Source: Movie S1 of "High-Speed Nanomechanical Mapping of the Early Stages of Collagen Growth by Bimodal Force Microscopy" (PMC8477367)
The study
The authors built an AFM that maps topography and mechanical properties together at high speed, and used it on purified collagen self-assembling on a surface. There are no cells.

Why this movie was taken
To follow collagen structures, including microribbons already known from electron microscopy and AFM, in all channels over time. Monomeric bovine type I collagen (3 µg/mL, PBS with 300 mM KCl, pH 7.4, 22 °C) was injected onto freshly cleaved mica and imaged in buffer. Three panels show the same area: left, height (0-6 nm; pale blue low, brown higher); middle, elastic modulus (0-8 MPa; dark blue low, red to yellow high); right, loss tangent, a measure of energy dissipation (0.59-0.84; dark purple low, pale pink high). Background is mica, which is really very stiff; its modulus appears to be masked as dark blue. Loss tangent should not be compared between mica and collagen. About 5 s per frame; printed clock 5 to 517 s. Scale bar 1 µm.

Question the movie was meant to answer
What happens to the collagen structures on the mica over time, and how do their height and mechanical properties vary in space and time?

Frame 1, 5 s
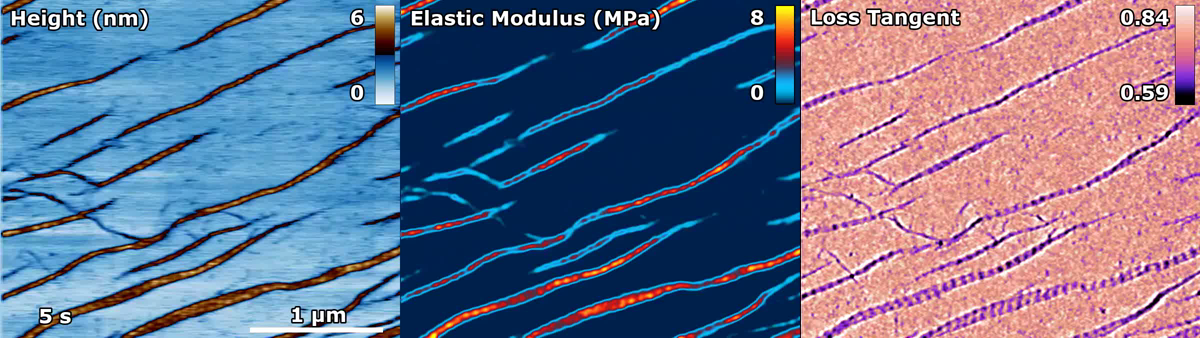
Type I collagen is a triple helix about 300 nm long and 1.5 nm thick. Known from other work, neighbouring molecules pack with a 67 nm stagger, so dense overlap zones alternate with gap zones holding fewer molecules; on mica, potassium favours this banding, and the crystal lattice guides the molecules' direction. With no cells or enzymes here, assembly depends on molecules binding to each other and to the surface. The experiment asks how assemblies grow or rearrange, and whether stiffness and dissipation follow their packing.

By 5 s on the clock, assembly is well under way: collagen has formed long, nearly parallel ribbons only a few nanometres high, far flatter than tissue fibrils. Stiffer spots recur along many ribbons roughly every 70 nm, and loss tangent alternates similarly along the broader ones, so staggered packing is probably already established. The thickest ribbons are stiffest, reaching several MPa, while their tapered ends are low and soft, probably because fewer molecules are bundled there; the soft rims may partly reflect averaging at the mica boundary. Thin, kinked strands that cross the common direction are probably loosely packed collagen not yet incorporated into ribbons. Bare mica remains between ribbons, leaving room for growth, which a single frame cannot show.

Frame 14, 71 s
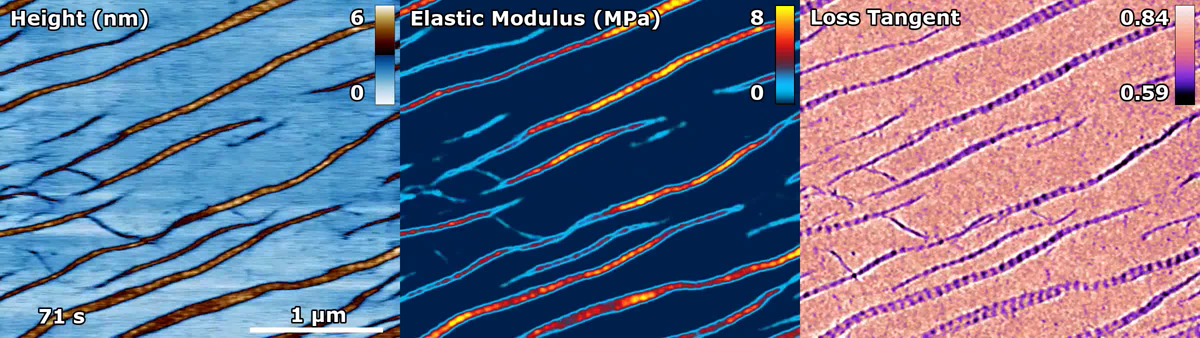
Collagen is still assembling: ribbons lengthen at their tips and take on molecules along their sides, probably from dissolved collagen and from loosely bound molecules on the mica. A ribbon entering from the left by about 25 s advances its tip nearly 1 µm by 71 s, roughly 20 nm/s, or about one 67 nm stagger every few seconds. Just below it, a tapered end extends until it joins the ribbon ahead, so growth also closes gaps end to end.

The thin ribbon below that thickens, and its beaded core stiffens toward the top of the scale. The broadest lower ribbon changes much less, which argues for local packing rather than a drifting tip calibration. Its clearer loss-tangent banding suggests added molecules take up the existing stagger.

Not everything grows: an isolated short strand becomes patchy and shorter, and a kinked branch thins while the aligned ribbons at both ends of it persist or extend. Misaligned collagen is probably held more weakly, though whether its molecules transfer to the ribbons is not resolved.

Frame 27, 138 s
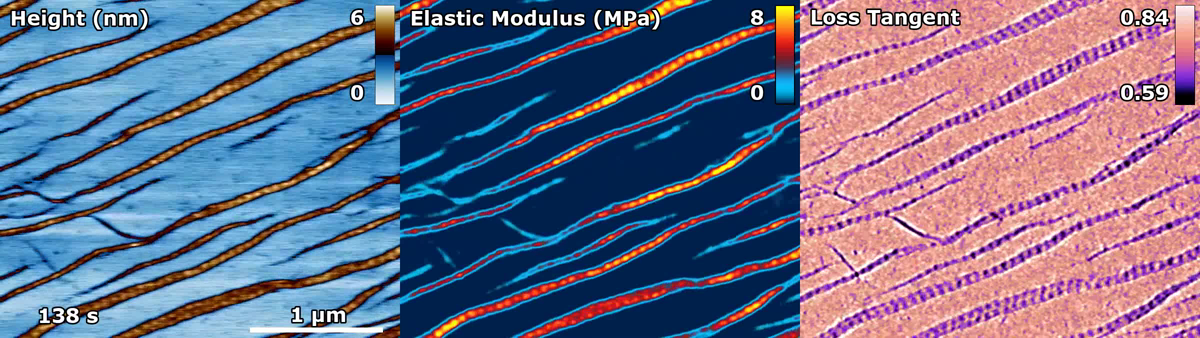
Collagen now joins neighbouring ribbons into longer ones, in two steps: a low, thin strand bridges the gap, then more molecules thicken it. Between the lower ribbons near the right edge, a gap of about 0.4 µm is bridged by 81 s but takes until about 107 s to fill out. Just above, the mid-field ribbon joins the one ahead by about 107 s, and the join later gains a stiff, beaded core, suggesting that its packing catches up with the older segments. Another ribbon grows the opposite way, its faint leading strand fluctuating before the thicker part follows, so extension is not limited to one direction. Weakly held molecules probably come and go until neighbours stabilise them.

Thin upper ribbons also stiffen, while the broadest lower ribbon loses its stiffest patch without obvious thinning. These opposite changes argue against a uniform calibration drift, and suggest that local packing or surface contact, not thickness alone, influences modulus. The kinked cross-strand persists without thickening, so growth still favours the common direction.

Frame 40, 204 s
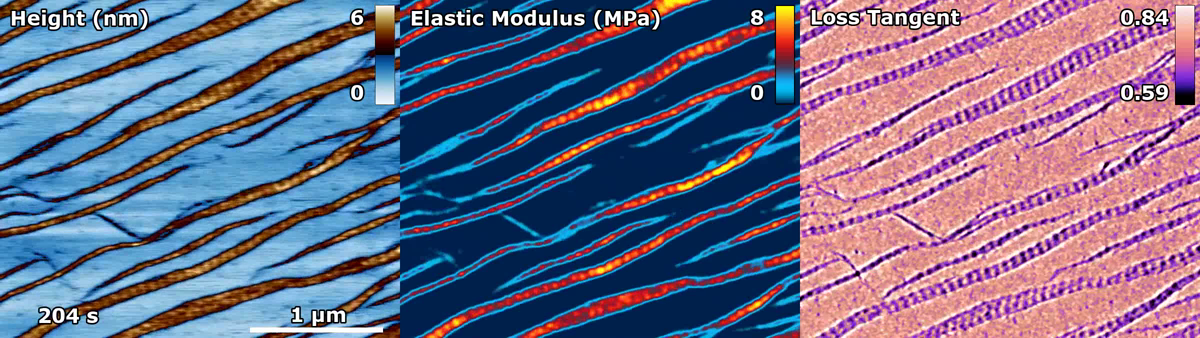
Collagen growth is shifting toward widening: the broadest upper ribbon gains material along its sides, going from about 90 to 115 nm in apparent width, and its bands extend across the new width in both modulus and loss tangent, so added molecules probably adopt the existing stagger. Its core softens modestly, from about 6.5 to just under 6 MPa, and much of the drop seen near 200 s is a dip shared with the broadest lower ribbon. Changing tip contact probably explains that dip, although looser packing of recent arrivals could contribute to the slower decline. The thinner ribbon just below stiffens from about 4.5 to 5 MPa over the same interval as it fills out.

Ends also keep growing. A short, soft strand in the space below that ribbon lengthens until it meets its neighbour by about 168 s, forming a side branch rather than an end-to-end join. It stays soft through 204 s, so contact alone does not bring dense packing. A free tip to the left advances only about 0.2 µm, far slower than the early tip, but gains a stiffer core. New faint strands appear in remaining gaps. The cross-strand fades and returns, consistent with weak holding.

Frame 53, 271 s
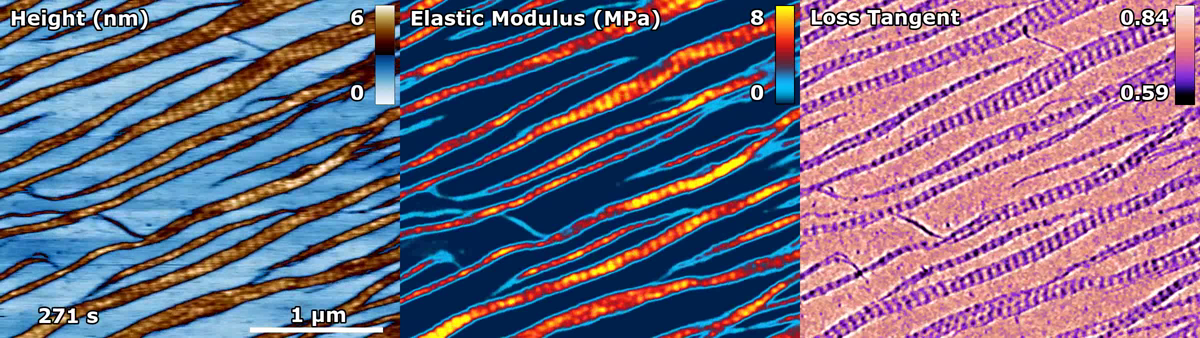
Collagen keeps filling bare mica, first as thin, soft strands that later gain stiff, beaded cores. From the junction near the right edge, one strand grows backward along the common direction, advancing at roughly 15 nm/s between 225 and 240 s and then more slowly. By 271 s much of it has a stiffer core behind a soft tip, so its packing probably matures from the older end forward. The soft side branch above also lengthens and meets the free tip to its left at about 230 s. Stiffer beads appear along it from about 235 s and cover most of it by 271 s, roughly 100 s after it first touched its neighbour, while the side junction itself is still soft. Dense packing thus follows contact slowly and does not start at the junction.

The broad upper ribbon widens further, its loss-tangent bands spanning the added width. Misaligned strands, including the bending cross-strand, stay thin and soft.

Modulus drops by 1-2 MPa across the mid-field ribbons at 215 and 261 s and is back by the next scan, about 5 s later, while the broad ribbons nearer the top and bottom barely change. Neighbours that the tip crosses one after another are affected together, so the cause is probably tip contact, and it need not touch every ribbon in a scan.

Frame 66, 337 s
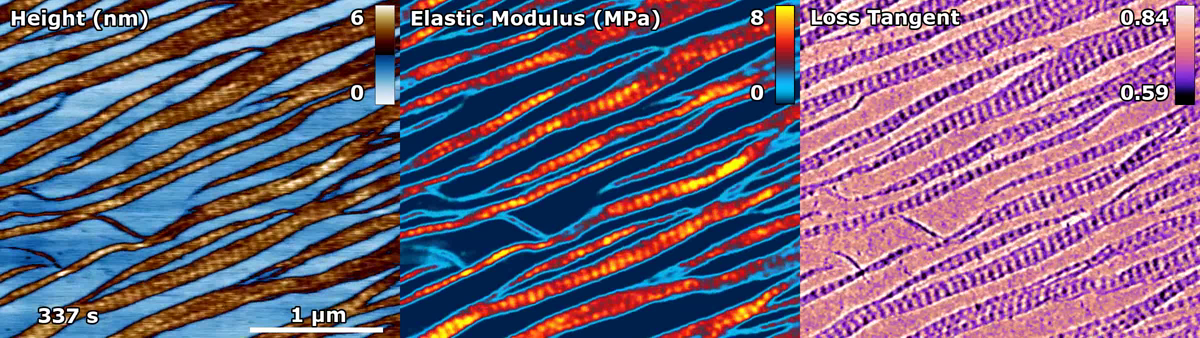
Collagen is closing the remaining gaps, and growing tips now tend to run into neighbours instead of crossing open mica. Between two lower ribbons near the right edge, a faint strand appears by about 291 s, advances backward along the common direction at roughly 15 nm/s between 302 and 327 s, and meets the ribbon below by 337 s. It is still soft, as earlier joins were at first. Below it, a tapered ribbon reaches the broad lower ribbon by about 302 s, with its stiffer core trailing behind the soft front. The backward-growing tip described earlier gains only about 0.2 µm, mostly before 302 s, then fluctuates, so molecules there probably attach and detach at similar rates.

The broad upper ribbon widens, and its loss-tangent bands still span it. Most ribbons read stiffer around 317 s and softer by 337 s; such a shared swing probably reflects tip contact. The same segment stays stiffest throughout, so differences between ribbons are more reliable than absolute values. The bending cross-strand stays soft, at about 2 MPa, but it has begun to build up, from about 1.8 to 2.4 nm above the mica between 261 and 337 s. Misaligned collagen can therefore gain molecules, only much more slowly than its aligned neighbours.

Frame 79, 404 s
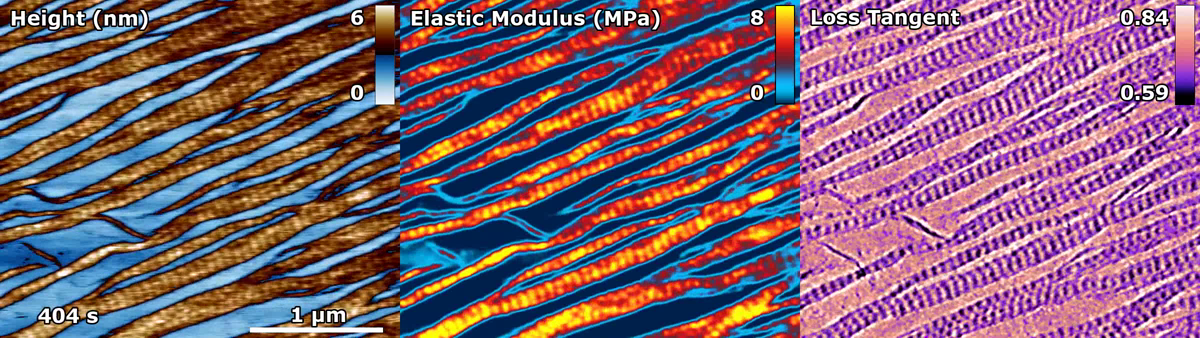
Collagen now thickens mainly where ribbons already lie side by side, so the bare mica between them narrows. The backward-growing tip in mid-field, which had stalled, advances again by about 0.4 µm between roughly 340 and 389 s, or about 8 nm/s, and a stiffer core follows its soft front. Its earlier pause was therefore reversible, probably reflecting the local balance of attachment and detachment. Beside the broad upper ribbon, a short, soft strand also extends backward, touches the neighbouring ribbon and partly stiffens.

Contacts can also loosen: from about 358 to 373 s, a thin side branch softens where it joined the ribbon above, leaving a ragged, soft end.

Modulus recovers from its dip at 337 s within about 25 s and then holds or eases slightly, again as expected for changing tip contact. Against that background the segment noted earlier as consistently stiffest falls from about 6.8 MPa near 353 s to 5.5 MPa by 404 s, level with the ribbon below it. Its rank was therefore not fixed; local repacking as collagen joins its sides could explain this. Loss-tangent bands persist across the widened ribbons, so stagger survives these stiffness changes.

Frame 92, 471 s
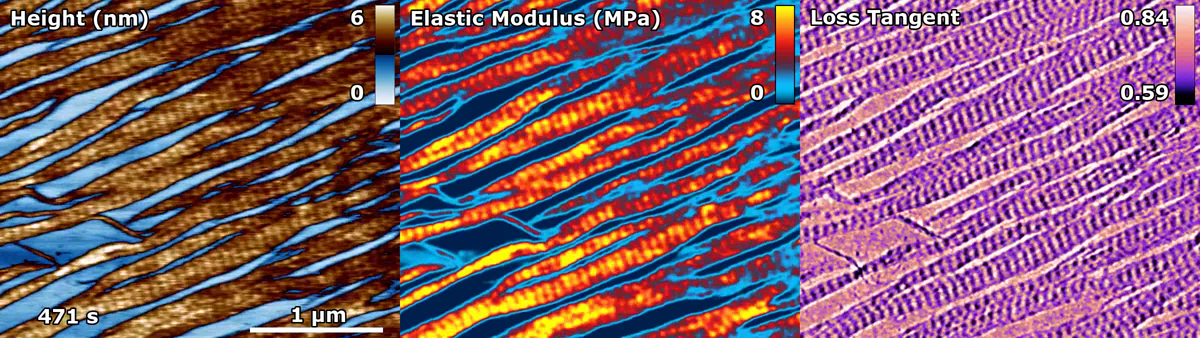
Collagen ribbons are now merging side by side. In mid-field, a narrow slit of bare mica still separates parts of two parallel ribbons at 404 s. Soft material spans it by about 414 s, the slit has largely filled by 424 s with the seam near 4 MPa, and by 471 s beads of high modulus spread across much of the merged width. Sideways joining thus follows the same sequence as end joins: collagen bridges first and packs more densely later. Loss-tangent banding persists in the merged ribbon, so the two staggers are probably compatible, though exact register is not resolved.

Above it, a tapered neck between two ribbon segments widens with soft collagen, most of which reaches mid-range modulus by 471 s.

Toward the crowded right side, mica shrinks to thin slits, yet the collagen nearest the edge softens steadily, from about 3.9 to 3.1 MPa, while ribbons on the left hold near 4.5 MPa. That uneven change is hard to explain by uniform tip drift; recently added, loosely packed collagen is likelier. The misaligned bending cross-strand barely widens, but its centre stiffens from under 3 to nearly 4 MPa. Denser packing is therefore not reserved for aligned ribbons; what the cross-strand lacks is sideways growth.

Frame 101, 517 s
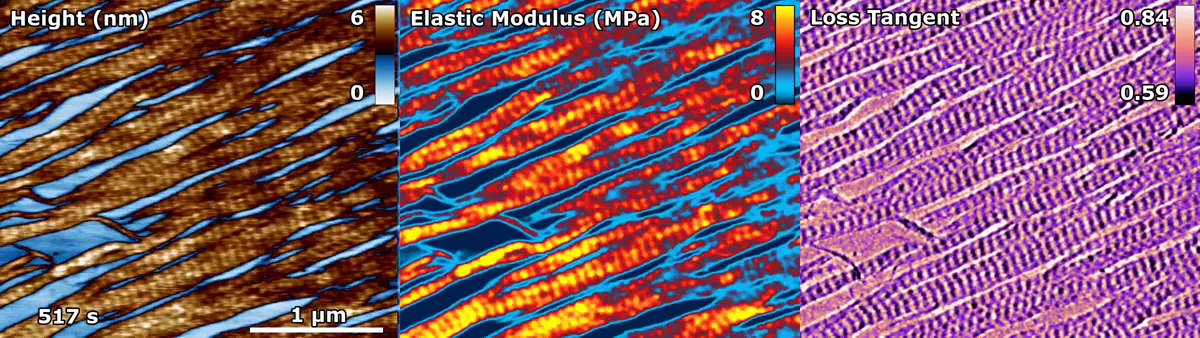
Collagen is now sealing the last strips of mica by closing them inward, with little open surface left for free tips; it covers nearly nine tenths of the area. In the crowded upper right, soft material bridges a slit between two ribbons by about 486 s, and by about 496-501 s only a small enclosed pocket of mica remains there. The fill is still soft at 517 s, as expected if bridging precedes dense packing. Molecules probably bind readily in such slits because they can contact a ribbon on each side, although depletion of dissolved collagen could also be slowing growth elsewhere.

Within the same area, one ribbon stiffens near its middle by about 486 s and stays stiff, while soft patches widen farther down near the right edge. The softening on that side is therefore patchy, but it has not reversed: collagen along the edge remains near 3 MPa while ribbons on the left stay around 4.5 MPa. Loss-tangent bands persist across the merged ribbons, so staggered packing survives while modulus remains uneven. Misaligned strands persist in the left mica opening and keep their stiffer centres without clearly thickening, even as collagen narrows its edges.

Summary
Type I collagen assembles here without cells: molecules bind to mica and to one another, probably in the 67 nm stagger known from other work (PMC9642350); the bands measure about 70 nm. By 5 s, aligned, banded ribbons a few nanometres high already lie on largely bare mica. Through about 140 s, tips advance, at up to roughly 20 nm/s, and ribbons join end to end. New strands keep filling gaps in both directions along the common axis, while widening becomes prominent from about 200 s. Soft collagen usually arrives first, and a stiffer, beaded core follows, often within about a minute and sometimes later. After about 400 s, neighbouring ribbons merge sideways; by 517 s they form a nearly continuous banded sheet with slits of mica, covered area having grown from under one fifth to nearly nine tenths. Growth mainly extends the layer across the surface, since height stays within a few nanometres. Dissolved collagen is the probable supply, but single molecules are not resolved, and some weakly held strands shorten, fade or loosen.

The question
The movie answers this partly. It clearly shows growth: separate ribbons at 5 s, joined and stiffer ribbons at 138 s, wider ones at 271 s, and merging into a sheet from 404 to 517 s. Height rises as thin strands fill out, then changes little while width increases. Modulus follows local height closely, from soft edges and new bridges to beaded cores near 8 MPa. On average it rises until about 360-380 s, then eases, and the right edge falls from about 4 to 3 MPa while the left holds near 4.5 MPa. Loss tangent alternates along ribbons, and its bands extend across added width at 271, 404 and 517 s. The causes of stiffness changes are less clear: brief swings shared by many ribbons, or by neighbours at 215 and 261 s, probably reflect tip contact, and narrow edges partly average with mica.

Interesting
1. Soft bridges stiffen after contact, as in the slit that filled from 414 to 424 s and became beaded by 471 s. Binding may precede dense packing. I am fairly confident of the sequence, less of the cause. Stopping the collagen supply just after bridging would test whether stiffening needs new molecules or only rearrangement.

2. The bending cross-strand stays narrow, roughly 50 nm, while aligned neighbours reach 200 nm or more. Yet it rises in height from about 260 s and gains a core near 4 MPa by 440-517 s. Mica may favour lateral binding only along its preferred direction, without preventing dense packing in other directions. Confidence is high for the contrast, moderate for the explanation. Varying potassium or using a non-crystalline surface should weaken the difference.

3. Ribbons extend in both directions, and one tip stalls from about 302 to 340 s before advancing again until about 389 s. Collagen molecules are polar, so ribbons may mix orientations, or both end types may accept molecules; the stall may reflect balanced attachment and detachment. The behaviour is clear, the mechanism speculative. End-specific labels and controlled collagen concentrations could separate these possibilities.

